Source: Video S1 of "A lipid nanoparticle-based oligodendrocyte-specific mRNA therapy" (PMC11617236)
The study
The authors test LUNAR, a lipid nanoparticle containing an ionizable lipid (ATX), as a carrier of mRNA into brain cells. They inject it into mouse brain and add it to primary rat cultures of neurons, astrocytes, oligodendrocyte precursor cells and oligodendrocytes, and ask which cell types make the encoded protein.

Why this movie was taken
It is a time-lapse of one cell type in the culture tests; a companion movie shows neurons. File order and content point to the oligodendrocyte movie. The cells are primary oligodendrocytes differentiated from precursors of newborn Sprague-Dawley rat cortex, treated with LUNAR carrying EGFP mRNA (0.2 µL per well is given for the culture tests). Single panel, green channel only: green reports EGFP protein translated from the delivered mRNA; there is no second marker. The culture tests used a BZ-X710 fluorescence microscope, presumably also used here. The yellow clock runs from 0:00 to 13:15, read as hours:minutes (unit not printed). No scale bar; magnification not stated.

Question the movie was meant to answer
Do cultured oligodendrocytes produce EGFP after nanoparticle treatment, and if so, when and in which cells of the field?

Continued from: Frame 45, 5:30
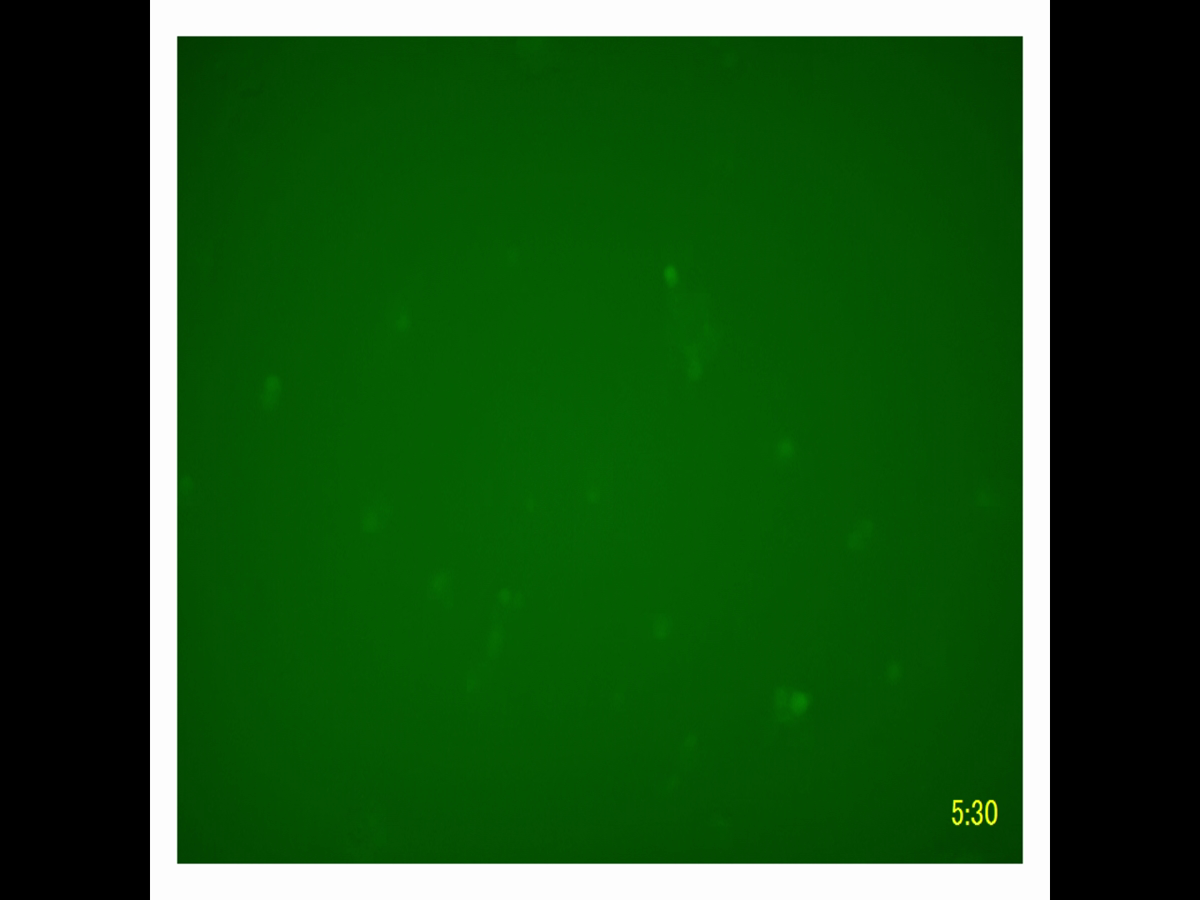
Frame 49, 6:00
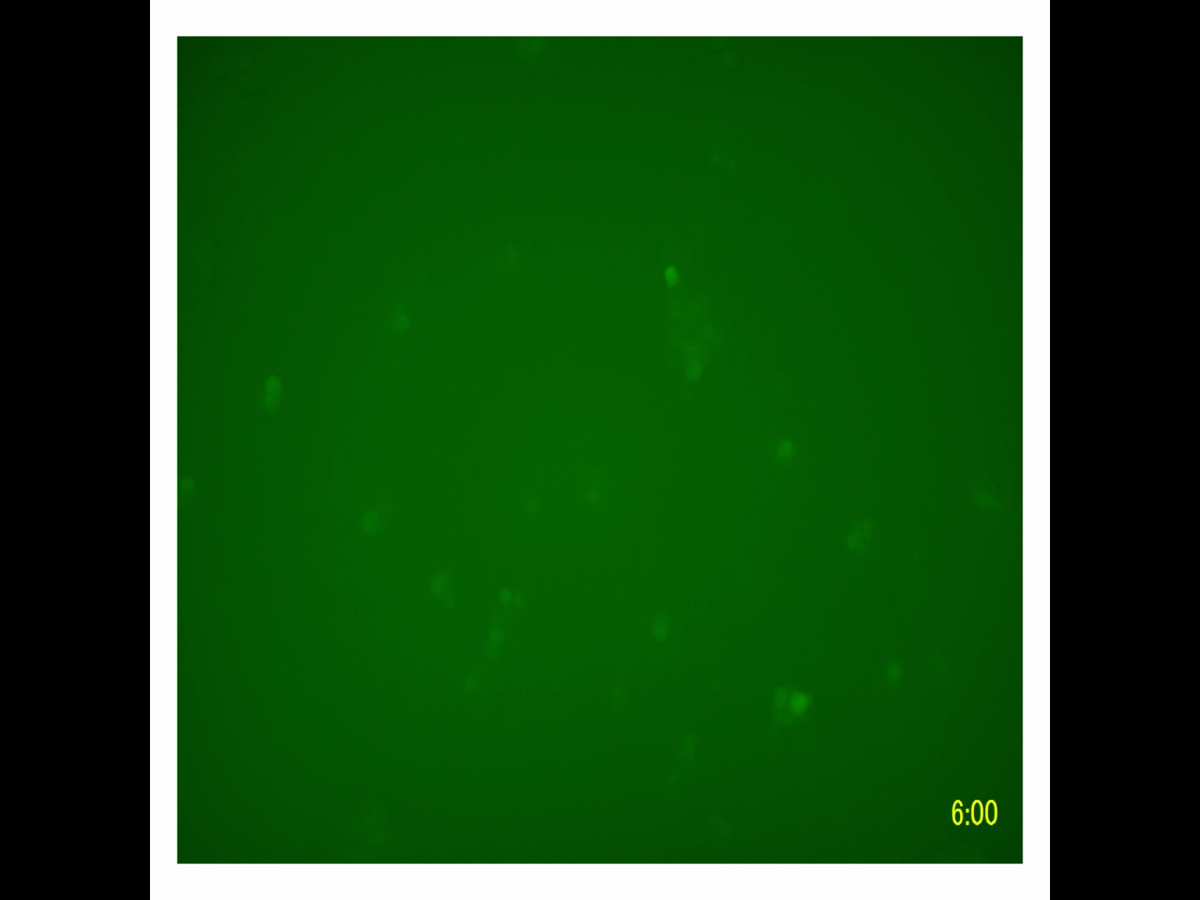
The oligodendrocytes continue to accumulate EGFP, and the gain now reaches the dim cells as well as the leaders. Against a nearly unchanged background, weak sites at both side edges and in the lower half become more definite by 5:45 and hold to 6:00, and a few very faint patches begin to show in the upper field. Cells that received less cytosolic mRNA, or began translating later, would be expected to cross the detection limit in this order.

The dim partner beside the bright body low on the right now resolves into a patchy, lobed form, probably one or more neighbouring cells. The diffuse part of the central cluster also gains faint strand-like texture, which slightly favours weakly expressing cells or their processes over inert autofluorescence. The short streak near the bottom consists of two faint bodies about two body widths apart, the upper one brighter, so it is more likely two cells than a filling process. A slight focus improvement could add to this detail. No branched arbor is resolved yet.

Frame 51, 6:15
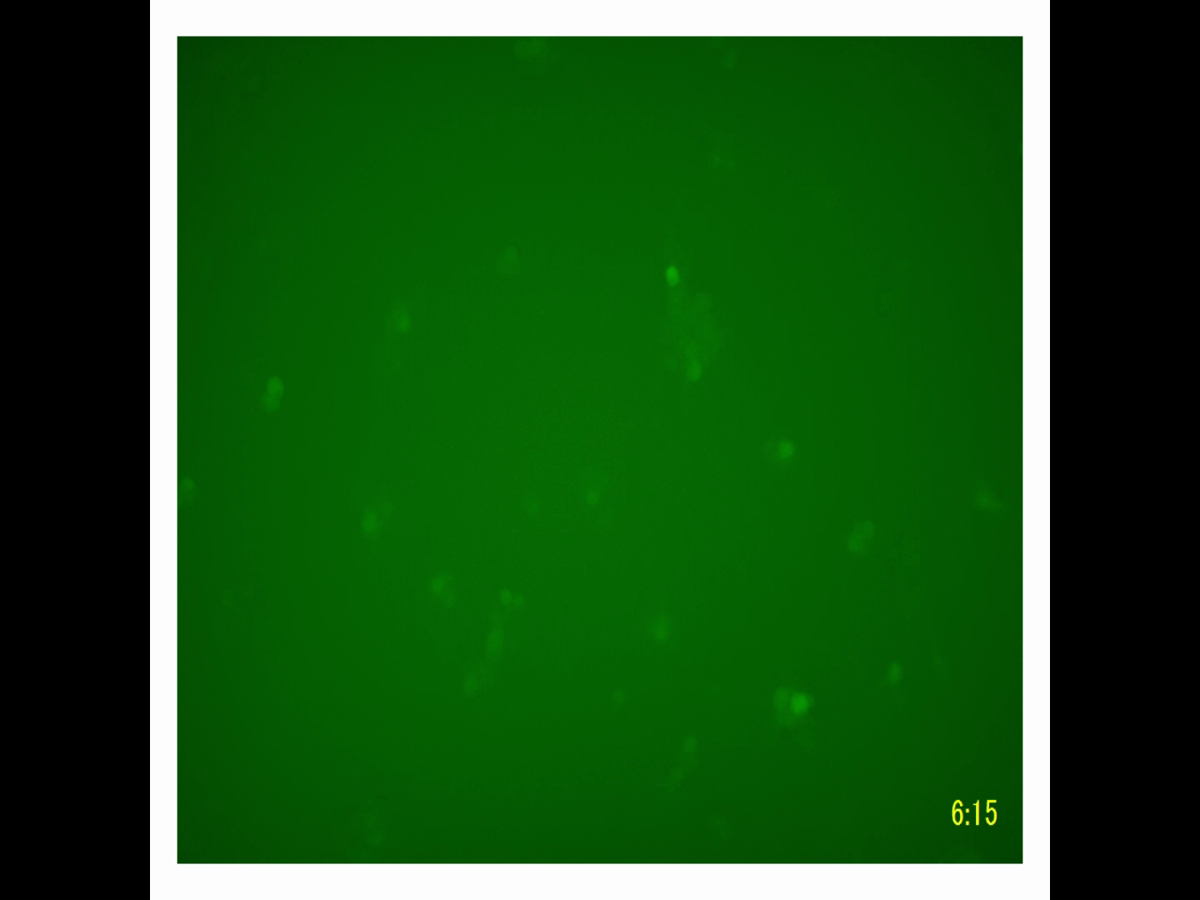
The oligodendrocytes continue to accumulate EGFP, but the size of this one step is uncertain because the whole field brightens by about eight per cent at 6:15, including areas without cells. Such a uniform lift points to medium glow, illumination or focus. The cells gain more than that, about a quarter over their local background, so illumination alone cannot explain it. The dim partners beside the bright body low on the right hold their contrast, and the patch in the upper field left of the cluster is more distinct. A very faint spot left of centre does not gain, so it remains doubtful as a strong expresser.

Several bodies now have faint surrounding signal, notably the one right of centre and those at lower left, and a barely visible strand runs from the early body above the cluster toward the upper field. Soluble EGFP spreading into thin cytoplasm and process bases could produce this, and slight defocus could add to the haloes. The central cluster now reads as a broader, continuous patch, perhaps overlapping weak cells or flattened cytoplasm, but no branched arbor or membrane sheet is resolved.

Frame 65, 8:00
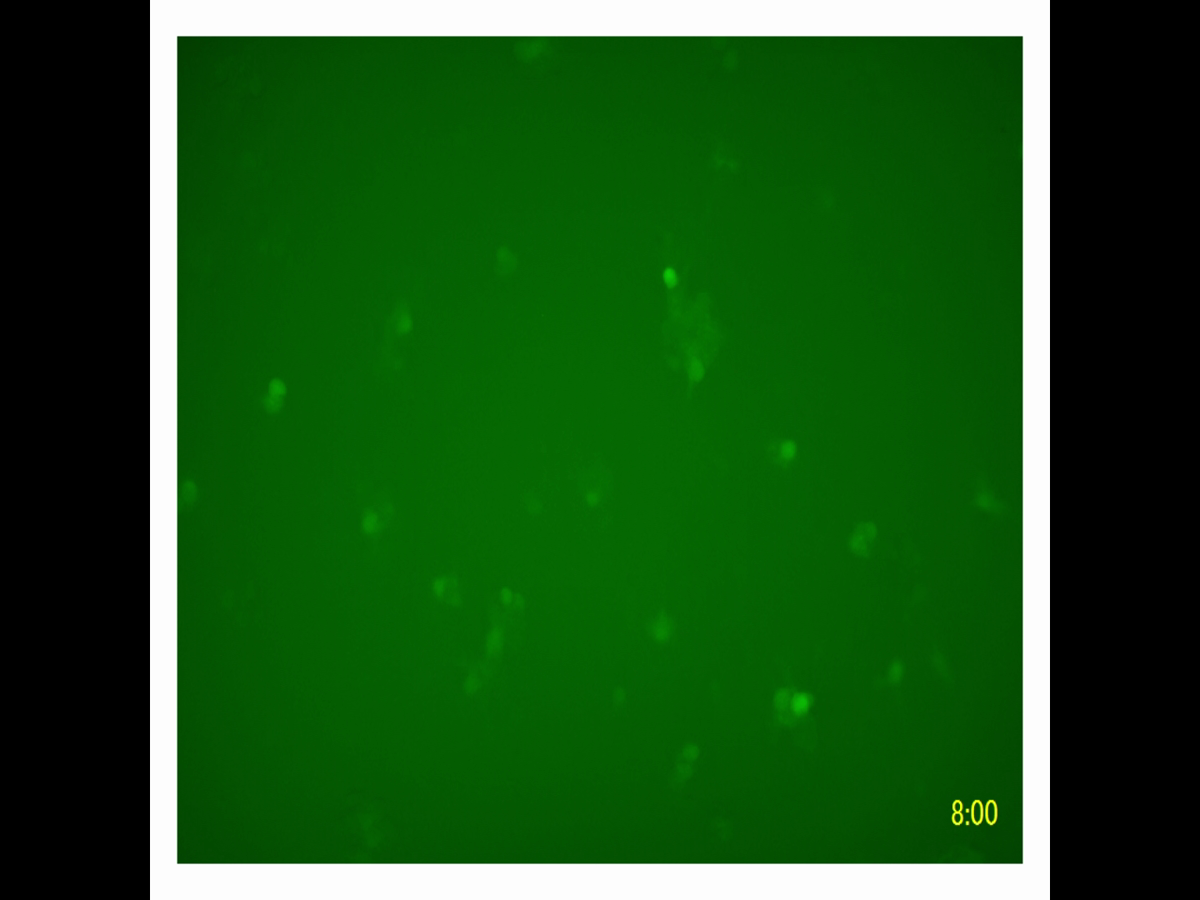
The oligodendrocytes keep accumulating EGFP at a steady pace, mostly at established sites. From 6:15 to 8:00 the signal above local background rises about 1.8-fold summed over the cells, while the background itself is no brighter. The leaders above the cluster, at far left, right of centre and low on the right all rise, and so do dimmer cells at lower left and in the upper field. Continuing synthesis, with maturation of EGFP already made, therefore clearly outpaces its loss; mRNA decay has not visibly slowed the rise.

The cells also move. The two bodies of the streak near the bottom draw together, from about two body widths apart to about one. This is probably one or both cells migrating or pulling on a shared contact; nothing shows a division.

The protein begins to outline cell shape: the lower body of the cluster gains a short tapering tip, a weak spindle-like streak emerges near the right edge, and the straight strand above the early body becomes traceable. Branched arbors remain unresolved, so shape still cannot confirm identity.

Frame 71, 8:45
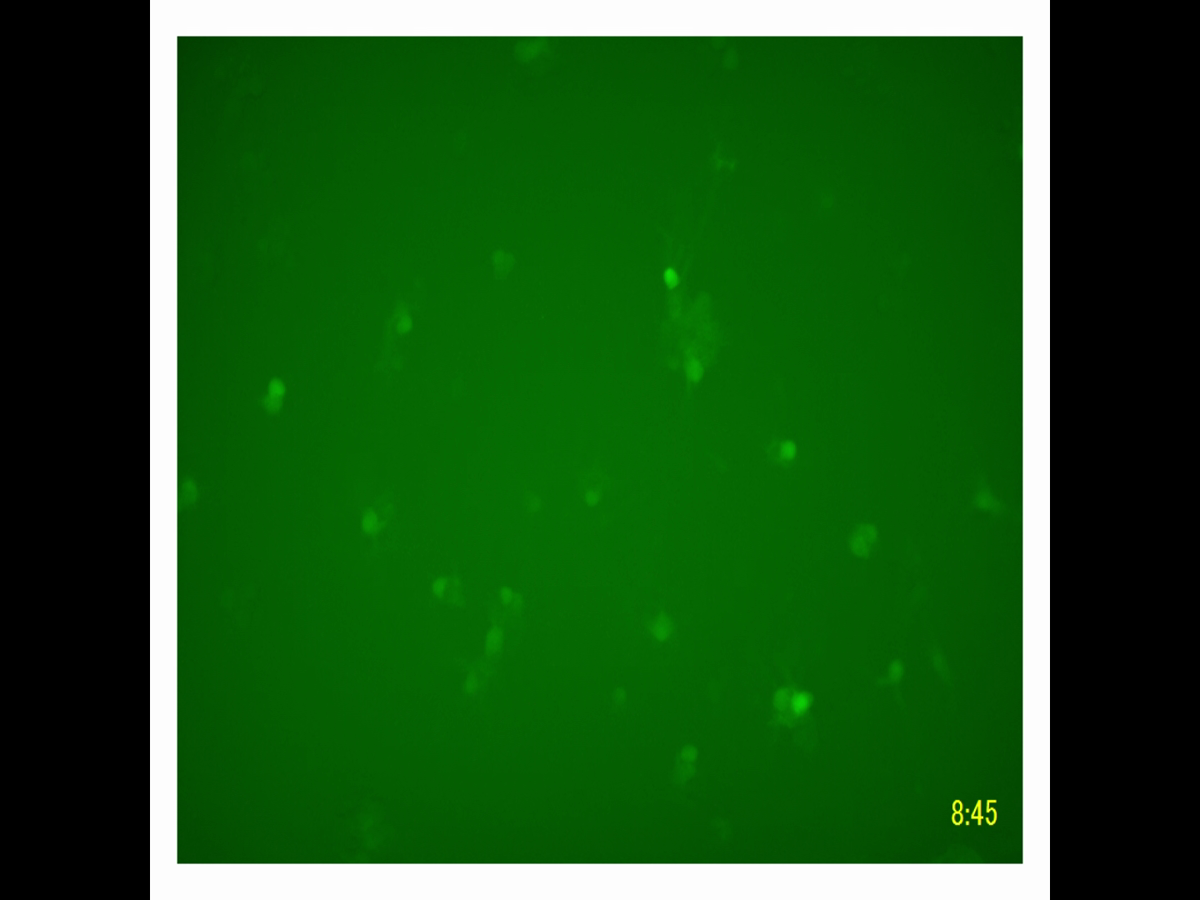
The oligodendrocytes have accumulated enough EGFP for their thin processes to show clearly. By 8:45, fine, nearly straight strands rise from the early body above the cluster toward a small patch in the upper field. The small body near the lower right gains short, thin extensions, first hinted at by 8:15, and faint strands also leave the bright pair beside it. These probably existed already and are filling: the long strand gains contrast along its length, with no visible tip advancing. Soluble EGFP generally diffuses through such processes within minutes, so visibility is probably limited by the small volume of cytoplasm there rather than by transport.

The cell bodies keep rising too, by about a quarter over local background in these 45 minutes, far more than the small lift of the field. Slightly sharper focus at 8:45 could help reveal the strands. They support living, process-bearing cells, but a few unbranched lines cannot distinguish oligodendrocytes from residual precursors or other glia.

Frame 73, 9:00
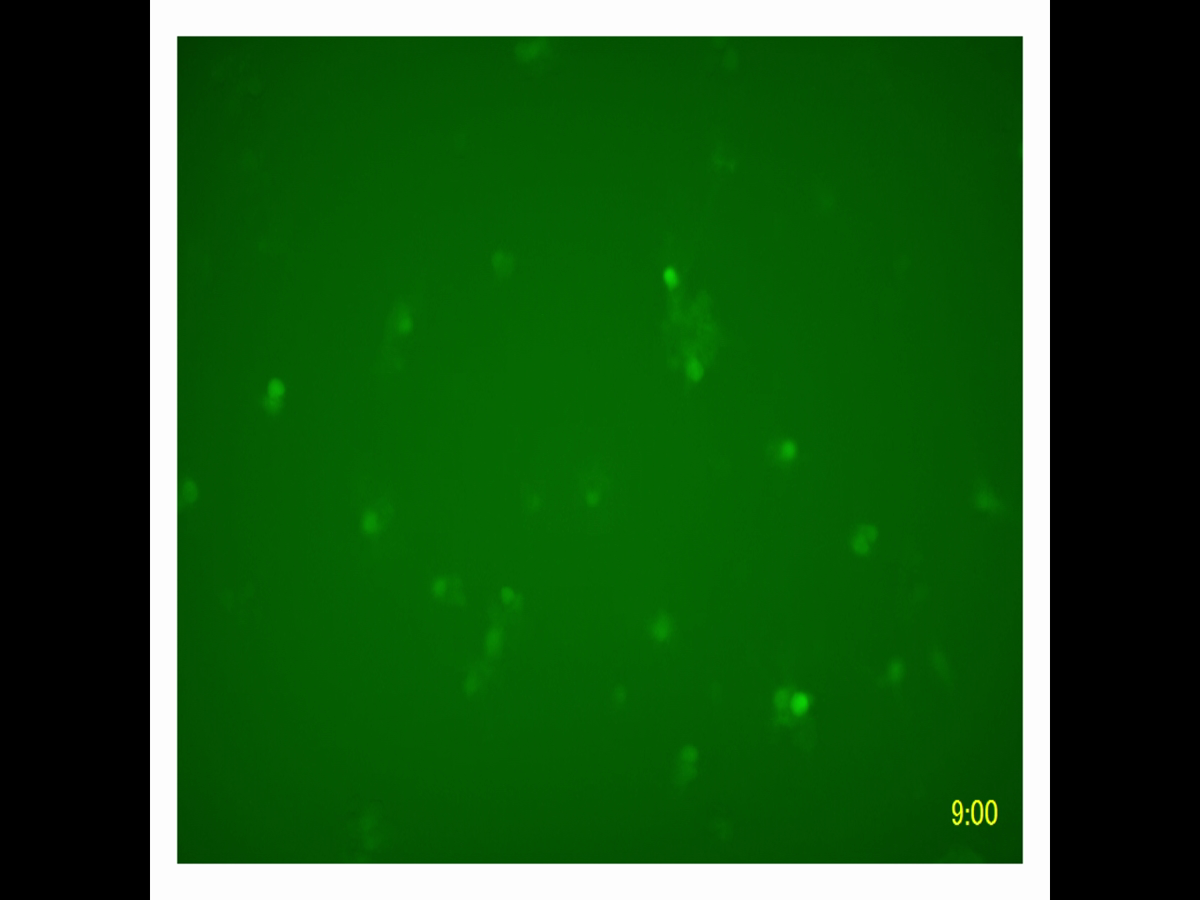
The oligodendrocytes show no clear change in EGFP content over these fifteen minutes; so short a step is within the measurement's fluctuation. The fine strands above the early body and the short extensions near the lower right weaken together, and many bodies lose their sharp edges while staying in place, as the background dims slightly. A small focus shift explains this better than cells withdrawing processes or losing protein: retraction would be expected to shorten individual strands from their tips, and nothing suggests a field-wide loss of EGFP, which is a stable protein in most cells.

Structures at another height sharpen instead. The bright body low on the right becomes rounder and separates more cleanly from its dim partner, supporting at least two unequally expressing cells, and the central cluster again shows a patchy, strand-like texture. Focus therefore modulates how well processes show, but the main strand remains stronger than at 8:00, so accumulation still explains its emergence. The leaders remain bright, so expression persists, although its current rate cannot be judged here.

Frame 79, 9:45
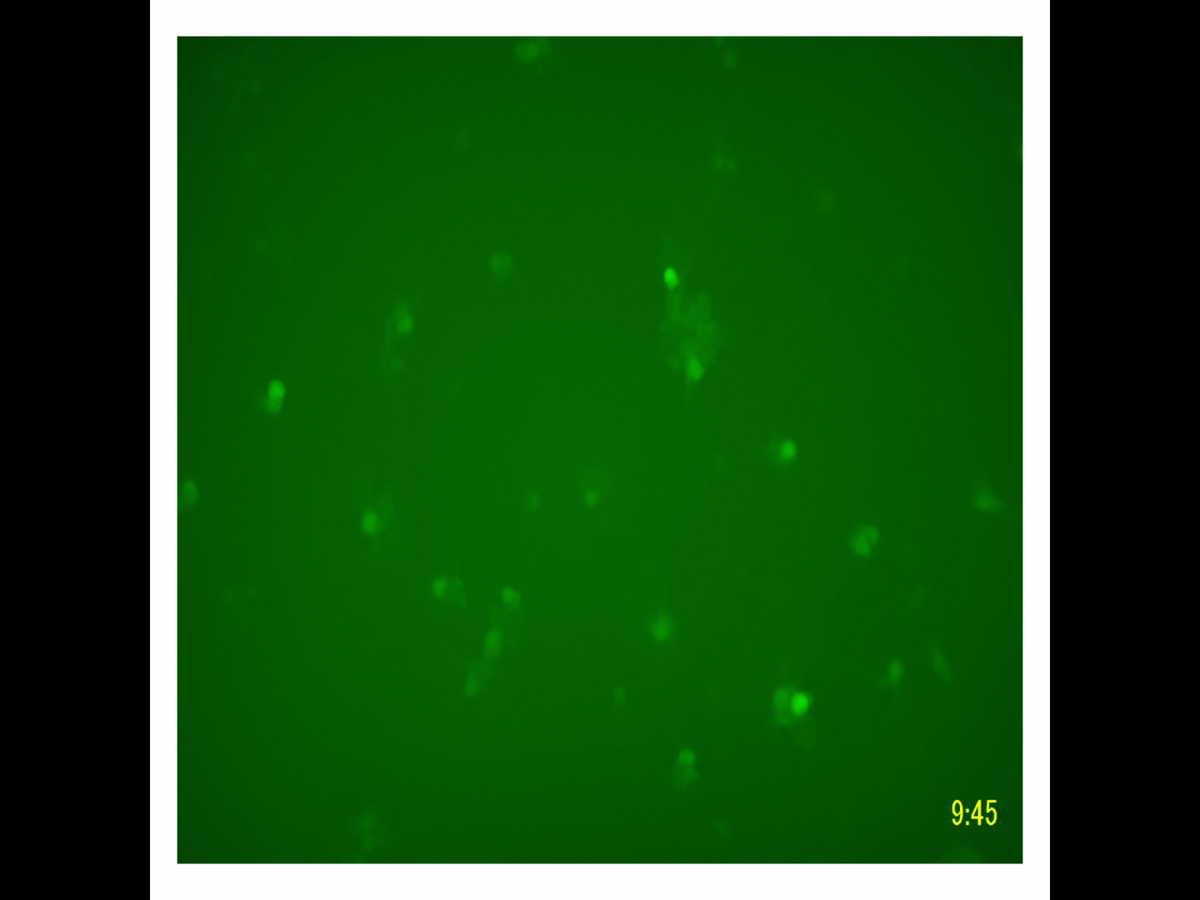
The oligodendrocytes keep adding EGFP, with no new wave of expressing cells. The same bodies gain about 14 per cent over local background from 9:00 to 9:45 while the background dims slightly, so the gain is new signal in the cells rather than a brighter field. Detail fluctuates: the bright body low on the right softens at 9:15 while a smaller neighbour sharpens, then recovers by 9:30, and the strand above the early body fades and starts to return, which fits focus better than a brief loss of EGFP.

The weaker cytoplasm is easier to follow by 9:45. The dim lobes beside and below that bright body, the elongated streak near the right edge and the patchy central cluster all keep their shapes, and a short, faint extension shows below the cluster's lower body. Their persistence favours weakly expressing cells or flattened cytoplasm over blur from bright neighbours. The bottom pair, which drew together earlier, now sits in contact as a compact bright upper body and a broader, dimmer lower one, probably two unequally expressing cells. No branched arbor is resolved.

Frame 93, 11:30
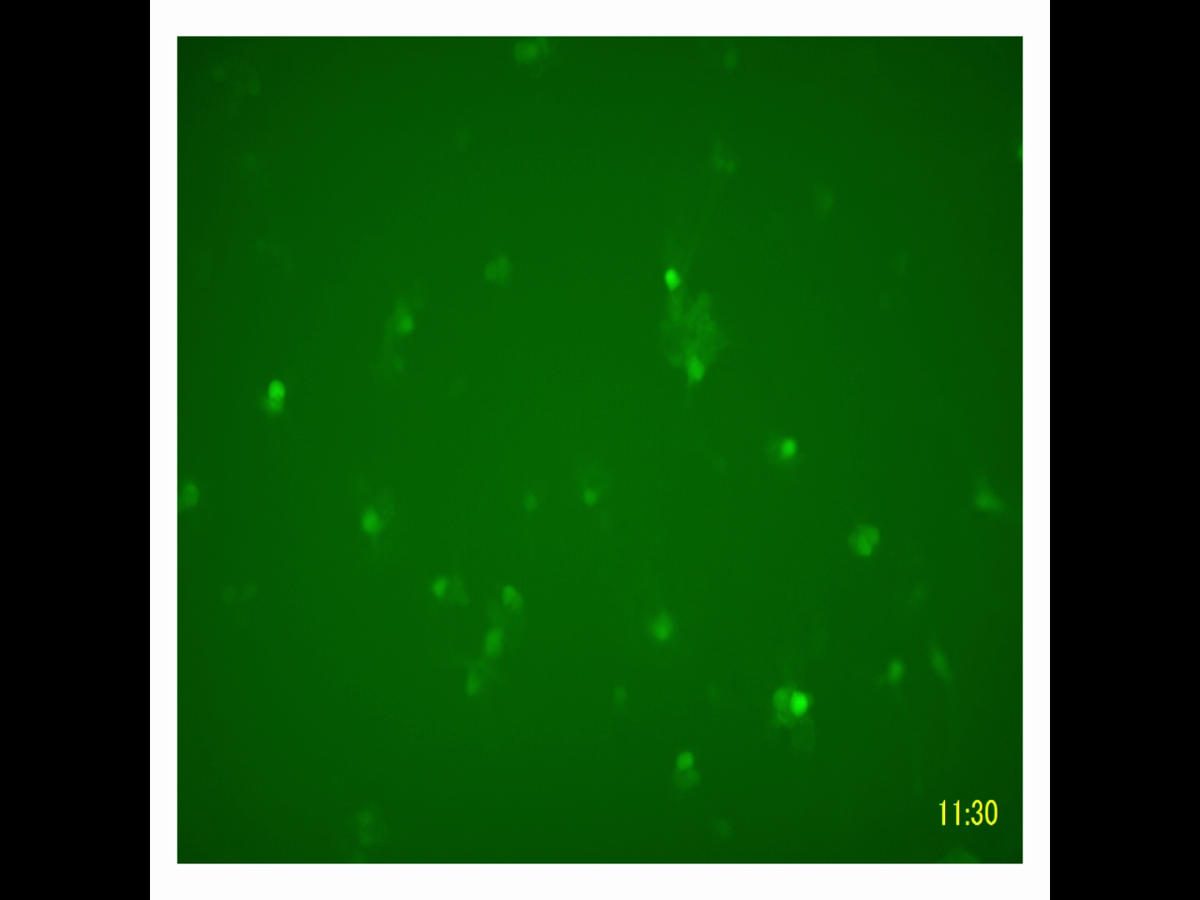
The oligodendrocytes keep accumulating EGFP without slowing: summed over the cells, the signal above local background rises by about a third from 9:45 to 11:30 against a similar background. The early leaders gain a fifth to a quarter, and the body at far left and the lobed body right of centre gain more, so the far-left cell overtakes the body above the cluster. The order of onset therefore does not fix the final amount. Synthesis and maturation clearly exceed loss; there is no plateau. One cell at the upper right margin becomes distinct, but it is cut by the field edge, so it may have drifted in rather than switched on.

The fine strand between the early body and the patch in the upper field, weak at 9:30, is strong again by 10:00 and still traceable at 11:30. Its return along the same path supports a real process that slipped out of focus, not one that retracted. Whether it joins two cells is unresolved.

The dim body in the upper field left of the cluster shifts by roughly a quarter of its width and looks more two-lobed, while most neighbours hold position. This could be soma movement or reshaping, but division is not shown.

